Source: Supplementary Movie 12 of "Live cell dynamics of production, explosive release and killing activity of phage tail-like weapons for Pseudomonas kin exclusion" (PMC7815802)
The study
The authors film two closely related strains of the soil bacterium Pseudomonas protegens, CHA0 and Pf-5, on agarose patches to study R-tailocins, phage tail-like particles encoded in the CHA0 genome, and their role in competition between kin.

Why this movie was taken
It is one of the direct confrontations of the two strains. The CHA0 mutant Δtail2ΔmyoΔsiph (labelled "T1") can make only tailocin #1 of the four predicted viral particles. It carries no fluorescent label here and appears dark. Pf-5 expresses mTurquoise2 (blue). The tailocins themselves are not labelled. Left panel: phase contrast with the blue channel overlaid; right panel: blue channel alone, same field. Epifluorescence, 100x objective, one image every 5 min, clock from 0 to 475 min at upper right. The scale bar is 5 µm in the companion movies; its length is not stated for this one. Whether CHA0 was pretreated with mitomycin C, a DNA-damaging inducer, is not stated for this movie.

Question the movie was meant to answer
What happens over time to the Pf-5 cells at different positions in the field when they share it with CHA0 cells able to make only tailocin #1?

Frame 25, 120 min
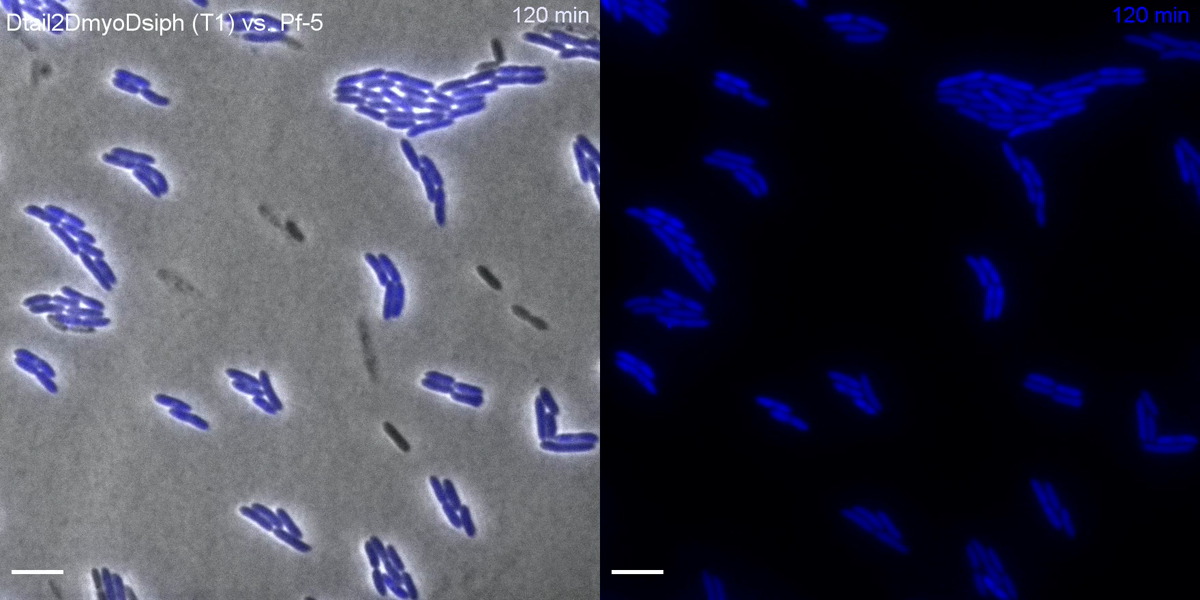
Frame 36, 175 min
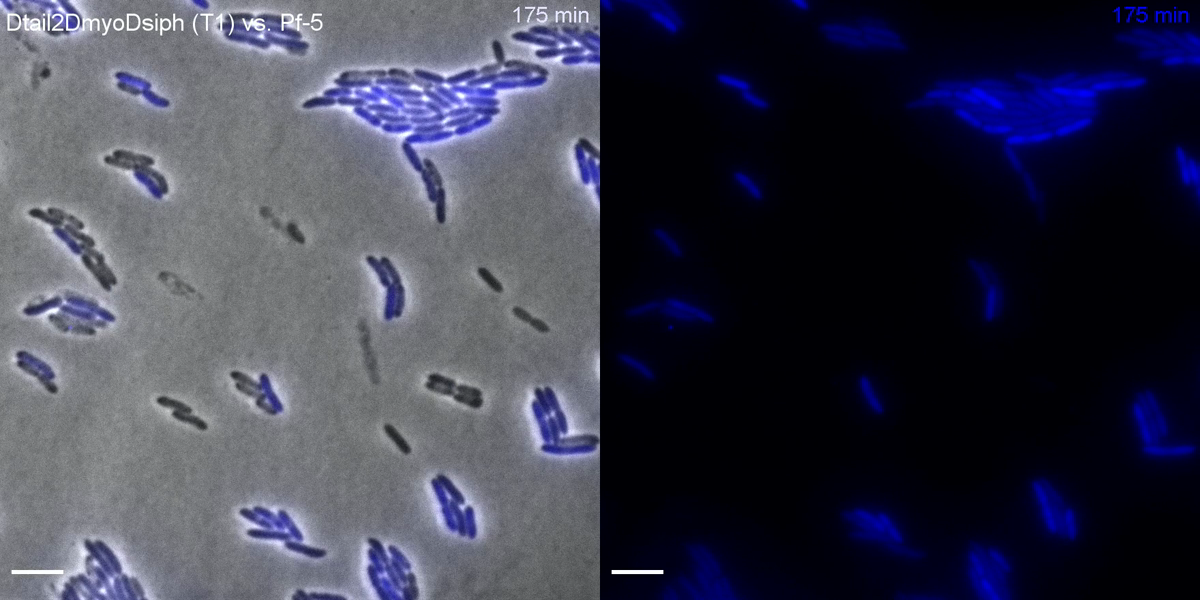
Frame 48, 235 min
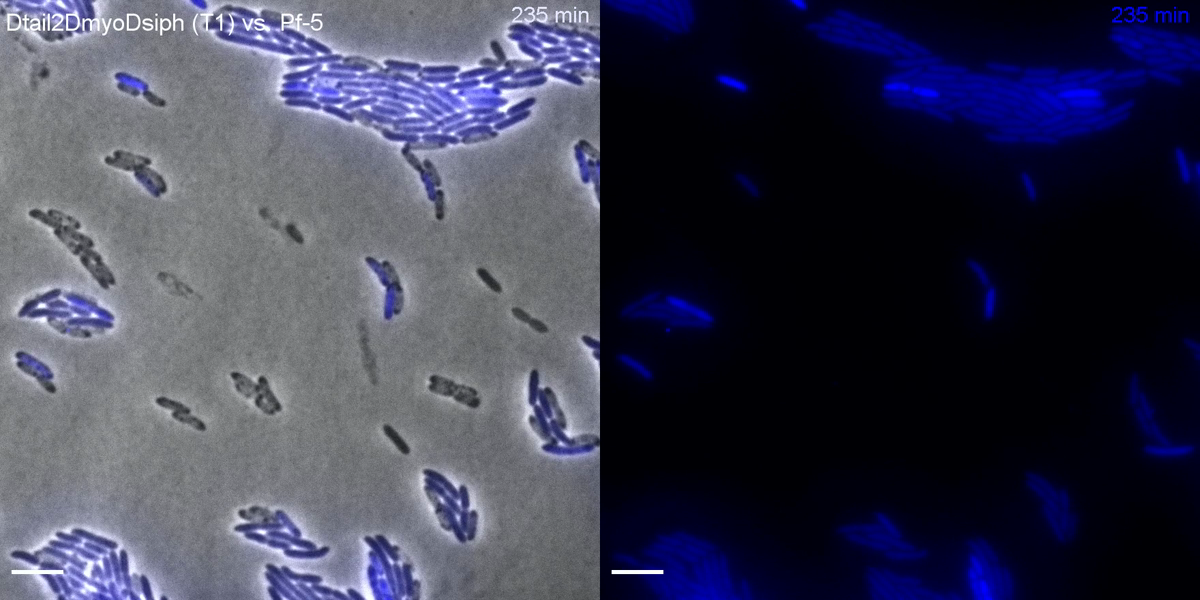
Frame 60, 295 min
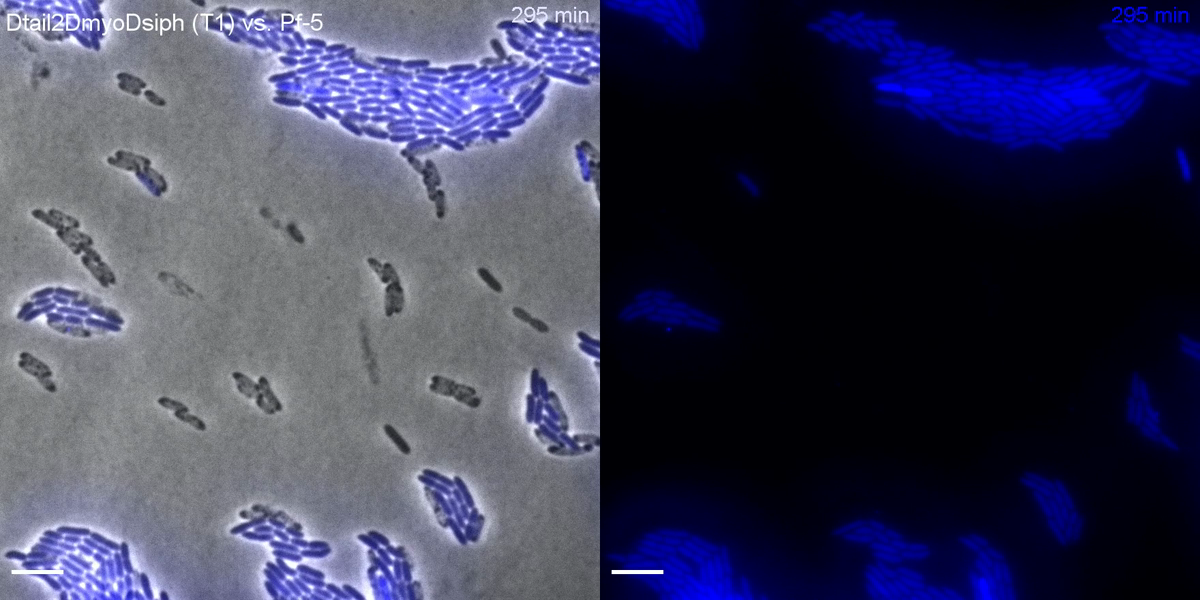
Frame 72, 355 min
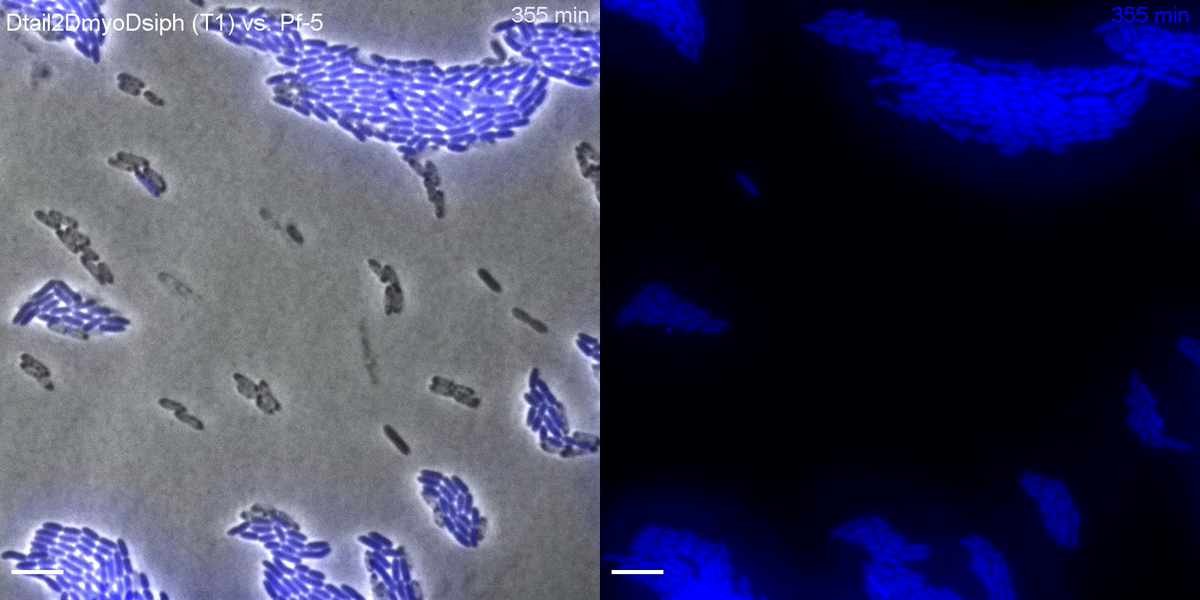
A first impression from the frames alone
A dying rind is replaced by a new colony margin that is not killed, which dates the end of effective attack. Seen: at 135-175 min a string of bright, non-growing cells lines the lower margin of the upper colony. They disappear from the marker channel between about 175 and 215 min, while dimmer dividing cells expand to form a new margin. That margin faces the same open agarose and loses few if any cells over the following hours. The left-tip and right-edge cells that empty late were already marker-rich before about 200 min. Inference: new lethal hits largely ended by about 200 min, roughly 80-100 min after the visible bursts, and later deaths are delayed outcomes. Either free particles were used up by cells and debris, or the new margin descends from tolerant cells. The notes infer exhaustion from the lack of bursts; margin replacement tests it more directly.

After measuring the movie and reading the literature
Cells stop growing early but empty hours later
In one movie, all 14 late-emptying bacteria whose length could be followed had stopped growing by about 165 minutes, so the dying colony rim seen to vanish at 180-205 minutes looks like a late trace of an earlier attack.

First, what could not be tested: no late-added Pf-5, no rechallenge of survivors and no label for free tailocins exist in these movies. The cause of the spared margin therefore stays open. Two results also count against a simple story: 5 of 9 fitted growth stops come before the first visible CHA0 burst (one by about 20 min), and one of seven untraced late cells may have stopped growing only near 205 min.

The observation itself holds. Four of four bright cells on the lower margin of the upper colony stop elongating, then lose their marker at 180, 185 and 205 min, leaving ghosts. Dimmer dividing cells from behind form the next margin, where the detector finds no further loss. Colony growth nearly stops after about 285 min, so the useful test window is about 80 min. An interior cell and upper-edge cells also died, so this was not a rind alone.

Growth tells more than emptying. Nine of nine isolated colonies stop gaining area between 77.5 and 107.5 min, near visible CHA0 fades at 100, 110 and 115 min. Of late-emptying sites, 0 of 14 traced elongate after about 165 min, although six traces begin only at 150-165 min; a surviving neighbour elongated and divided under the same tracking. In Movie 10, two of two Pf-5 groups stop or nearly stop near 150 min and lose marker about 45-180 min later. In both tailocin #2 control movies Pf-5 area keeps rising, while the same measure collapses in Movie 10.

I infer a short period of hits followed by a long, variable delay to loss of contents. Membrane depolarization is the accepted mechanism but was not measured here. The reader's date of about 200 min is an acceptable but loose upper limit; the rind's disappearance is a delayed outcome and does not date the end of attack. Exhaustion of particles, absence of further bursts and shielding all fit the spared margin; a tolerant lineage is less likely but untested.

The paper uses Movie 12 to show distant killing after induction. Its Supplementary Fig. 4b plots an early fall in Pf-5 counts in liquid and a surviving plateau, so early killing with survivors is already there in bulk. What remains new in what I read is the per-colony growth-stop timing and the delay to emptying. This is a useful correction of modest novelty.

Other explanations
1. Free particles used up by cells and ghosts. For: 0 detected losses on the new lower margin. Against: equally explained by no visible bursts after 115 min; particles are invisible. About 40% as a contributor; untested.
2. Shielding: rind cells and ghosts took hits for cells behind. For: survivors lie directly behind the rind. Against: an interior cell was also killed; distance to bursters and colony size are confounded. About 35% as a contributor; untested.
3. Tolerant or resistant lineage. For: persistence to tailocin is known in another species. Against: dying and dividing cells are intermixed in the same colony; no rechallenge exists. About 10%.
4. New hits continuing to about 200 min or later. For: emptying continues to 335 min; x374,y560 may have stopped near 205 min. Against: 0 of 14 traced late victims elongate after 165 min. About 15%, for a minority of cells.
5. Starvation or carried-over MMC causes the stop. For: general slowing after 285 min. Against: neighbouring Pf-5 grow from 110 to 285 min, and Pf-5 with induced tailocin #2 producers keep growing. About 3%.
6. Display artefact. For: blue is rescaled. Against: phase change to ghosts is independent. Under 2%.

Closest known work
PMC7815802 (source, opened): nearest. Same movie; reports distant killing, states membrane depolarization as the accepted mechanism, and plots an early bulk fall in counts with a plateau. Left as new: per-colony growth-stop times and the delay to emptying. PMC8092213 (opened): P. syringae tailocin rapidly permeabilizes most cells and leaves non-genetic persisters; stained populations, no lineage timing. PMC9213528 (opened by keyword, little text returned; abstract seen): same CHA0/Pf-5 pair, LPS/O-antigen determines sensitivity; not timing. PMC12694933 (abstract only): R-pyocins kill by one depolarizing hit. PMC7035299 (abstract only): model of self-protection of colonies against phage; resembles the shielding rival.

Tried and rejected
Fixed blue thresholds across frames: rejected, display is rescaled. Bright-cell count in the upper colony: not used as evidence; the count rises from 0 at 120 min to 7 at 210 min, then falls, which taken literally could suggest newly bright cells up to 210 min, but merged and missed cells make it unreliable. Box-based darkness of single CHA0 cells: failed for two by box placement; replaced by a fade finder, which also gave a small hit at 30 min taken as movement; in Movie 10 it also includes movement hits. Area of chain x429,y181 rises again after 165 min because the upper colony enters its box; only its early break is used. Mixed colonies with survivors keep growing and were not used to date arrest. Late candidates at x570,y450 (230 min) and x280,y51 were rejected as not emptying. The lost-area sum in control Movie 11 is not zero (2,945 px over the movie, against 25,993 in Movie 10); these losses were not inspected, so occasional loss there is not excluded. Literature search on dead-cell shielding was mostly irrelevant. Distance dependence of killing was not measured.

